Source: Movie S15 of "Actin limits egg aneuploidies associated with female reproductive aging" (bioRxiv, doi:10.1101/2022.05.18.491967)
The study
The authors ask whether the actin cytoskeleton affects how sister chromatids behave in mouse eggs, including when cohesin, the complex that links sister chromatids, is reduced. They combine actin or microtubule drugs with TRIM-Away, in which an injected antibody and the ubiquitin ligase TRIM21 send a target protein for degradation.

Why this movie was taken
It is the Cytochalasin D-only arm of an experiment combining Cytochalasin D (disrupts F-actin) with SiR-Tubulin (stabilises microtubules). A living metaphase II-arrested egg from a young mouse, expressing TRIM21, was treated with Cytochalasin D and then injected with a low concentration of antiserum against the cohesin subunit Rec8, to degrade it only partially. Magenta is H2B-mRFP, marking chromosomes; the spindle is not labelled. What the grey background shows is not stated. Single panel, confocal z-stacks about 40 µm deep (1.5 µm sections), 5 min apart, 37 frames, printed clock 0 to 180 min. Scale bar 10 µm.

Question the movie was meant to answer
How, if at all, do the arrangement and position of the chromosomes change over three hours in an egg with partially degraded Rec8 and disrupted F-actin?

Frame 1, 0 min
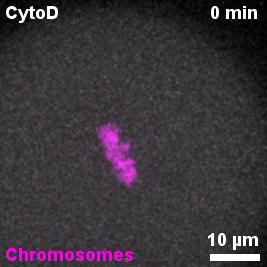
This mouse egg is paused at metaphase II, where each chromosome is still a pair of sister chromatids held on the spindle by microtubules pulling toward opposite poles. Rec8-cohesin around the centromeres resists that pull, and the balance keeps the pairs aligned at the spindle equator. Normally the arrest lasts until fertilisation, when separase cleaves Rec8 and the sisters part. Here TRIM21 should instead send antibody-bound Rec8 for degradation, but only in part, so some linkage should remain, somewhat like the cohesin loss described in ageing eggs. Cytochalasin D disrupts F-actin, which in mouse eggs is found within the spindle as well as at the cortex, where it helps hold the spindle in place. The test is whether weakly tied sisters stay together and aligned without it.

At the start, cohesion looks sufficient for alignment: H2B-mRFP marks one compact plate, about 14 µm long and 4 µm thick, with no chromosome lying apart from it. One small lobe juts from a flank, probably a chromosome slightly off the equator or a protruding arm. The unlabelled spindle presumably runs perpendicular to the plate. Individual sisters cannot be resolved, so some pairs may already have loosened, and this frame does not show how much Rec8 remains.

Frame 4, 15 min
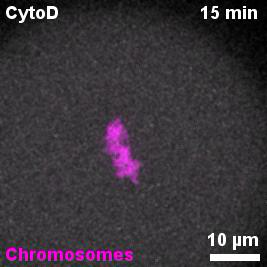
Weakened cohesion is still holding the chromosomes as one aligned group. H2B-mRFP still marks a single plate of about 14 µm, and no sister chromatid has moved away toward a presumed pole. The chromosomes are not locked in place, though: the lobe on the flank persists at 5 min but no longer stands out by 10 min, while gaps and bulges shift along the plate and a short tip now extends from one end.

This is probably small chromosome movements about the equator, as microtubules pull paired kinetochores back and forth, plus bending of flexible arms. If the lobe was a displaced chromosome, its rejoining the plate would suggest its sisters were still linked and under tension from both sides. A slight turn of the plate could also change its outline, since individual chromosomes cannot be followed. So far, disrupting F-actin and partly degrading Rec8 have not scattered the chromosomes, but slow loss of cohesion could still be under way.

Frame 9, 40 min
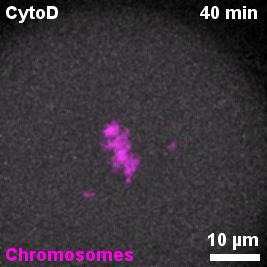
Cohesion has now probably failed in at least one chromosome. Once its sister chromatids come apart, nothing opposes the poleward pull of microtubules on each, so they move in opposite directions. H2B-mRFP marks a faint body beside each flank of the plate at 35 min, and by 40 min two small bodies lie on opposite sides, each roughly 9–10 µm from the plate's plane. If they are the same two, each travelled about 5–6 µm in five minutes, near 1 µm/min. That is several times the 0.28 µm/min measured for chromosomes in normal mouse anaphase II (PMC2664963), so something that usually slows chromatids may be missing. Each body carries close to one-fortieth of the egg's starting H2B-mRFP signal, as one of its 40 chromatids would, although overlap within the plate makes this rough. Their near-simultaneous departure suggests one split pair, though single chromatids from two chromosomes remain possible.

Most chromosomes stay in a plate about 13 µm long, now more ragged, so this is not a whole-egg anaphase. That fits partial Rec8 loss, with the weakest linkage failing first. The spurs on both flanks at 25 min may have been chromosomes stretching under tension. Disrupting F-actin may have contributed, but this movie alone cannot show that.

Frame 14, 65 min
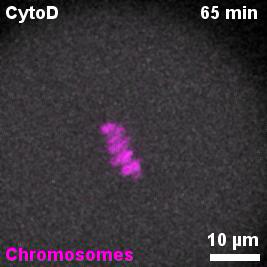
Most chromosomes still appear to hold enough cohesion to stay aligned: H2B-mRFP marks a plate about 13 µm long throughout, with no further scattering. Its shape keeps changing, and by 65 min it shows short bands crossing its width, possibly chromosomes stretched along the spindle axis, though single sisters cannot be resolved.

The two stray bodies did not stay at fixed, pole-like positions. By 45 min one lay about 3–4 µm nearer the plate's plane and the other about 1 µm nearer, and by 50 min the first had moved outward again by 2–3 µm. A single chromatid has one kinetochore and no partner to create tension, so its microtubule attachments tend to be unstable; that could produce such wandering. This makes the simple one-way poleward movement suggested at 40 min less certain.

One body is missing from 50 min and the other from 55 min. They may have left the imaged depth or rejoined the plate, but no return was captured, so their loss does not show restored cohesion.

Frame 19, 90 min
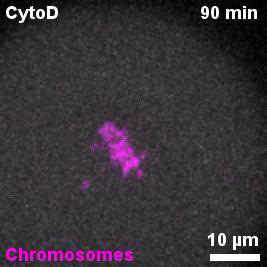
Individual chromosomes are escaping the plate again, so the losses near 40 min were not a single episode. H2B-mRFP still marks one aligned plate through 75 min. At 80 min a lobe protrudes from one flank, then probably detaches as the body about 7 µm from the plate's plane at 85 min and 9 µm at 90 min. It covers roughly 4 µm in the first five minutes and 2 µm in the next, as if pulled quickly poleward and slowing near a pole.

No matching body appears on the opposite side, so this could be one chromatid whose sister stayed near the equator, an intact chromosome that lost its balanced attachment, or a chromatid that had rejoined the plate earlier. By 90 min, a faint body beside the same flank, a spur on the other and a small body at one end suggest further loosening. Most chromosomes remain aligned, consistent with linkages failing one by one as Rec8 is depleted, rather than separase triggering a synchronous anaphase.

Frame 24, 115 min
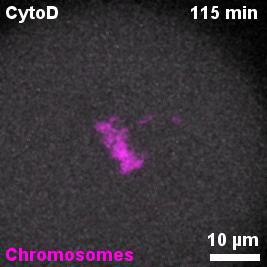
More chromosomes or single chromatids are now leaving the plate, on both sides, as expected if Rec8-cohesin keeps failing pair by pair. The body that escaped earlier moves from about 10 to 16 µm from the plate's plane by 105 min, slowing in the last step, so my reading that it was already near a pole at 90 min was too early. From 95 min a second body lies about 12 µm out on the opposite side and stays at 12–14 µm. It could be the missing sister, but its departure was not captured.

Escape is not always one-way. An elongated body leaves one end of the plate by 100 min, H2B-mRFP there is a spur at the plate at 110 min, and a similar body is detached again at 115 min. This suggests unstable kinetochore attachments, probably without balanced tension. At 110 min the far body is gone and one lies about 7 µm out; it is absent by 115 min, with identity and fate unclear.

Most chromosomes remain in a plate about 12 µm long, ragged at one end, so enough linkage probably persists.

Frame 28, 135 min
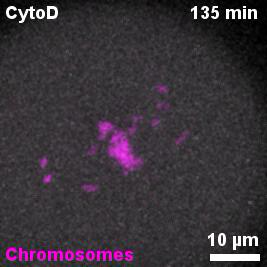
Cohesin-based linkage is probably now failing in several chromosomes within minutes, so my earlier picture of pairs giving way one by one no longer describes the pace. Two stray bodies are present until 120 min; by 125 min the outermost is no longer seen, one end of the H2B-mRFP plate frays and a small body lies beside each flank. By 130 min several bodies lie on both sides, and by 135 min there are about ten: four on one side, six on the other, the farthest 14–16 µm from the plate's plane. If the streak at 130 min became the far pair, they moved about 1 µm/min or slightly faster, again well above the pace of normal mouse anaphase II. Dispersal to both sides in similar numbers fits sisters pulled toward opposite poles, though pairs cannot be traced.

The bodies spread widely rather than converging, perhaps because mouse egg spindles have broad poles. A plate of about 11 µm remains, one end nearly detached, so many chromosomes probably keep some linkage; this argues against a normal synchronous anaphase, without excluding partial separase activation.

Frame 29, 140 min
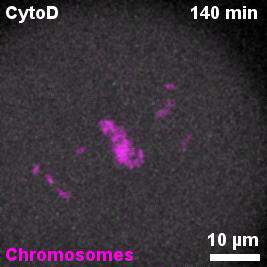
The escaped chromatids are probably being drawn poleward and held near a common distance, while the chromosomes that remain linked realign. On one side, H2B-mRFP marks three bodies about 15–17 µm from the plate's plane, in a row roughly parallel to it. If the body 10 µm out at 135 min is the one now at 15 µm, it moved about 1 µm/min, while its two outer neighbours barely advanced, as if they had neared a broad pole. I called the bodies spread rather than converging; on this side they now gather at a similar distance. Opposite them, several bodies also appear 1–2 µm farther out.

The nearly detached end has rejoined a continuous plate of about 12 µm, suggesting balanced attachment and tension persist there. The two bodies nearest the plate on one flank are gone, either reincorporated or pulled outward. A loop at the plate's other end may be chromosomes bulging from the equator. About eight bodies remain, similarly divided between the sides, supporting sister separation without proving pairs.

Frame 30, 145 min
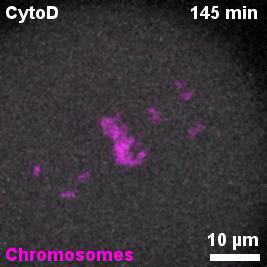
The balance of forces on the remaining chromosomes still looks unsettled, while escaped bodies, probably chromatids, keep moving poleward on one side. There, three bodies shift outward by about 2–3 µm, two of them reaching 16 µm from the plate's plane and the third about 13–14 µm, near 0.5 µm/min and slower than the earlier burst. A fourth lies at about 8 µm, either drawn back slightly or newly released.

On the opposite side only three bodies remain. Two stay far out, but the middle of the former row is gone, and one now lies about 10 µm out. It may have fallen back about 6 µm, or the body nearer the plate may have moved outward and sideways, so that row was not stably held at a pole.

H2B-mRFP still marks a continuous plate, but the loop has opened into a hook and small buds protrude from the same flank. My suggestion of realignment was therefore too strong: enough linkage probably persists to keep many chromosomes together, without restoring an orderly equator.

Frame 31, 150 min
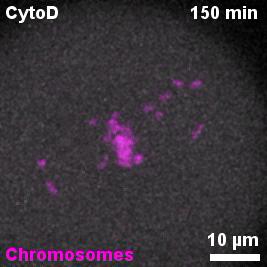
Cohesion is probably failing in more chromosomes, as H2B-mRFP now marks about ten detached bodies, compared with seven at 145 min. On one side, six bodies are strung out from about 7 to 17 µm from the plate's plane. The elongated body there may have resolved into the two nearest ones, but its previous shape could also have been two chromatids overlapping. Opposite them, two bodies lie about 16 µm out, and two faint ones about 4–5 µm from the plate. At least one of these probably left the plate's flank, while the other could be the former mid-distance body drawn back.

The remaining plate is still about 11–12 µm long. It is compact at one end but loose at the other, the hook is now a separate-looking body beside it, and its long axis has turned by about 9° since 145 min, which could be reshaping or a small turn of the spindle. This spread of distances suggests staggered release and wandering of poorly attached chromatids rather than one synchronous anaphase, and it weakens my 140 min idea that they gather at a common pole distance. The compact remainder probably still keeps some linkage.

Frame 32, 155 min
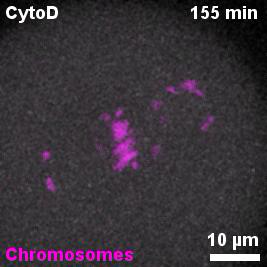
The escaped bodies, probably single chromatids, are again drawn poleward on the more crowded side, while the plate turns and changes shape. If each body kept its order along the string, most moved outward by about 1.5–2.5 µm, near 0.3–0.5 µm/min, with the farthest now clustered about 15–17 µm from the plate's plane. Two could instead have slipped back, since similar bodies cannot be told apart. A faint new body lies about 6 µm out, possibly released from the bud on that flank. Opposite, the two far bodies stay near 15–16 µm, and one near the plate has fallen back to within about 3 µm, so outward travel is still not universal.

H2B-mRFP now marks two blocks joined by a narrow waist. The loose end has gathered into one block, while the formerly compact end is ragged, with an oblique band crossing it. The plate's long axis has turned a further 10–15°, but the line joining the bodies on the two sides has not followed, so this step could still be chromosomes rearranging within the plate. My compact, still-linked remainder at 150 min looks less secure: chromosomes there may be stretching, although enough linkage probably persists to keep most near the equator.

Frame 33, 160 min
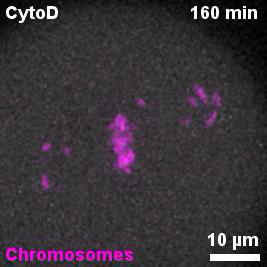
The egg's chromosomes are sorting into two populations: escaped bodies, probably single chromatids, gathering toward the poles, and a remainder drawn back to the equator. On the crowded side, five bodies now cluster about 13–19 µm from the plate's plane. Several are rods angled inward toward the same outer region, as expected if kinetochores lead toward a shared, broad pole and arms trail. This revives the common-pole idea I had weakened at 150 min.

The three bodies about 6–9 µm out on that side are gone from there. One may have reached 13 µm (roughly 1 µm/min or faster), and another may be the body now about 4–5 µm out. Opposite, a body at 11 µm could be one of those formerly near the plate, pulled out at a similar speed.

H2B-mRFP again marks a continuous plate, about 11.5 µm long, without the narrow waist or end buds. Enough linkage probably persists there to recover tension, though reabsorbed single chromatids could also be included. The plate's long axis has turned about 25° since 145 min, and the line joining the bodies on its two sides has now turned about 10° the same way, so the spindle itself is probably turning rather than the plate only reshaping.

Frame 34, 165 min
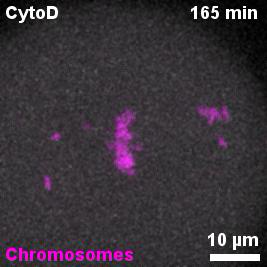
The escaped bodies, probably single chromatids, keep gathering near one pole while others wander back, so the two populations are still exchanging members. On the crowded side, rods that were separate now partly overlap in a tight group about 15–20 µm from the plate's plane, with one body apart. Their 1.5–2.5 µm outward shift (0.3–0.5 µm/min) supports a shared poleward destination, though overlap in depth could exaggerate the convergence.

Opposite, one far body stays near 15 µm, another falls back to about 13 µm, and the third, if the same, drops from 11 to 7 µm, as expected from unstable attachments. On the crowded side the body nearest the plate is gone, and the adjacent plate end now leans toward where it lay, so it probably rejoined. The line joining the two groups of bodies has turned another 8° or so, in the same direction as the plate, which supports a turning spindle.

H2B-mRFP marks a plate lengthened to about 13 µm, with faint buds on opposite flanks at a similar level. These may be sisters pulled apart, or unrelated chromosomes loosening. Many chromosomes remain equatorial, but this argues against the settled remainder I implied at 160 min.

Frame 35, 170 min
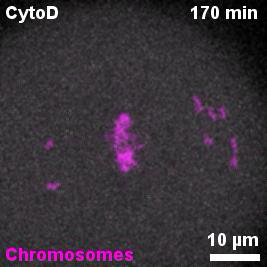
The escaped bodies, probably single chromatids, are spreading out again near one pole, so the tight gathering I described at 165 min was partly overlap or short-lived. On the crowded side, the group resolves into three rods about 14–20 µm from the plate's plane, little farther out than before. A fourth body lies near 16–17 µm, and an elongated pair appears about 22 µm out. The lone body formerly near 20 µm either fell back about 3 µm or joined that pair; the pair's other member may have been hidden in the group or come from another depth. Their wide spread again suggests a broad, loosely organised pole.

Opposite, one rod stays about 14–15 µm out but has turned nearly a right angle, as if its attachment shifted, while its neighbour moves outward to 15 µm. The body at 7 µm is gone, perhaps reabsorbed.

H2B-mRFP marks a plate of about 12 µm, now broader and fainter midway, with bulges on both flanks. Chromosomes there are probably stretching or loosening, while the ends stay compact.

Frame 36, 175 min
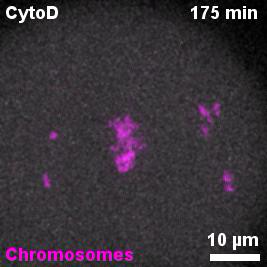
The linkage holding the equatorial chromosomes together is probably loosening further. No additional body is clearly free, with about eight detached at both times. H2B-mRFP shows the plate, still 11–12 µm long, now frayed at one formerly compact end and diffuse midway, with faint spurs on both flanks. Only the other end stays dense, so the compact ends I described at 170 min were not lasting. Opposing spurs fit sisters stretched toward opposite poles, but loose arms could look similar.

The escaped bodies, probably single chromatids, mostly shift sideways rather than poleward. The far pair, if the same, slides about 6 µm parallel to the plate (over 1 µm/min) while staying 20–22 µm out. A continuing slow turn of the spindle could supply part of this, since the plate tilts about 4° and the line joining the two groups of bodies about 6°, but the pair swings about 16° around the plate's centre and neighbouring bodies move differently. They may be switching microtubules around a splayed pole, or have left the spindle altogether. Opposite, one rod turns again while holding its distance, suggesting unstable attachment.

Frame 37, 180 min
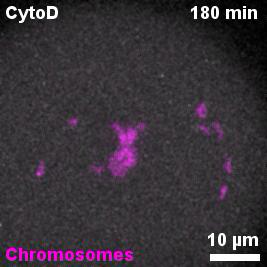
Sister chromatids are probably being pulled apart at the plate itself. At its formerly frayed end, H2B-mRFP now marks two compact lobes divided by a cleft, with arms splaying toward opposite sides, as expected if weakly linked sisters are under opposing tension. I read that end as simply loosening at 175 min, but it has regrouped. A narrow waist joins it to the remaining block, and a faint body about 5 µm from the other end is probably newly released.

On that same side, one escaped body falls back from about 14 to 10 µm (near 1 µm/min) while its neighbour edges outward, so unstable attachment persists. Opposite, the far pair has separated to about 5 µm, which argues against two linked sisters.

After three hours, roughly eight bodies lie scattered on both sides of an 11 µm plate. Dispersal was staggered and partly reversible, fitting partial Rec8 loss; without a control, the contribution of F-actin disruption remains unresolved.

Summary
In metaphase II eggs, microtubules pull sister chromatids toward opposite poles while Rec8-cohesin holds them together, so balanced tension keeps chromosomes at the equator. Here H2B-mRFP marks one compact plate at 0 min, still intact at 15 min. Two bodies appear on opposite flanks by 35–40 min and are lost from view by 55 min. From 80 min others escape, and some seem to return. Dispersal surges at 125–135 min, to about ten bodies on both sides. Outward movement reaches about 1 µm/min, several times the 0.28 µm/min reported for chromosomes in normal mouse anaphase II (PMC2664963).

After that, the bodies wander, turn and sometimes fall back, while the plate frays, partly regroups at 160 min and ends with a cleft and waist. At 180 min about eight bodies flank a remaining plate of about 11 µm. They are probably mostly single chromatids: the first two each carried about one-fortieth of the starting signal, and by the end the plate has lost about a fifth, as eight of 40 chromatids would take. Some later rods are up to twice as bright, so undivided chromosomes are not excluded. The likely explanation is linkages failing at different times as Rec8 is depleted, after which lone kinetochores lack stable, opposed attachments. Rec8, microtubules and actin were not visible.

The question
The movie answers the descriptive question clearly, but the cause only partly. A single aligned plate (0 min) loses chromosomes or chromatids in stages (40, 90 min), then more extensively after 125 min (145, 160 min). By 180 min about five bodies lie on one side and three on the other, some about 20 µm from the plate. The plate's centre moves only about 2 µm, and a substantial equatorial group persists, so separation is incomplete and partly reversible. Similar bodies on both sides favour sister separation, but pairs could not be traced. In the companion movies from the same experiment, the DMSO egg never shows more than about three free bodies, none beyond about 12 µm; the SiR-Tubulin egg keeps nearly everything aligned, and the egg given both drugs frees one or two. The comparison suggests that disrupting F-actin increases scattering and that dynamic microtubules drive it, but it rests on one egg per arm. In other work, Cytochalasin D also sped chromatid scattering in eggs with reduced Rec8 (PMC12618256).

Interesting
1. Dispersal surges at 125–135 min after a long, sporadic phase. Another Cytochalasin D egg in the study likewise frees and regains a chromatid early, then scatters after about 90–120 min. Rec8 may have crossed a threshold: separation rises sharply below about half the normal level (PMC12618256). Lost tension in neighbours or partial separase activation is possible. Confidence in the surge is moderate, in its cause low. Imaging tagged Rec8 with a separase sensor, and repeating with separase inhibited, would separate these.

2. Some bodies reach 20–22 µm from the plate. The labelled spindles in the two SiR-Tubulin arms are 27–31 µm long, about 14–16 µm from equator to pole, though the drug may alter length. This spindle may have lengthened or splayed, or chromatids may have left it. The distance is fairly sure, the explanation not. Labelled tubulin and pole markers with kinetochore tracking would tell.

3. The plate keeps its place, but its long axis turns by about 25° between 145 and 160 min and further by 180 min. The line joining the bodies on its two sides follows the same way, by nearly 30° in all, so the array probably turned as a whole rather than the plate only reshaping. Confidence in the turn is good; whether the spindle turned within the egg, or the egg itself, is open. Weakened cortical anchoring is one guess, but a plate in one DMSO egg of the study also turns by more than 45°. Imaging spindle and cortex with and without Cytochalasin D would test this.

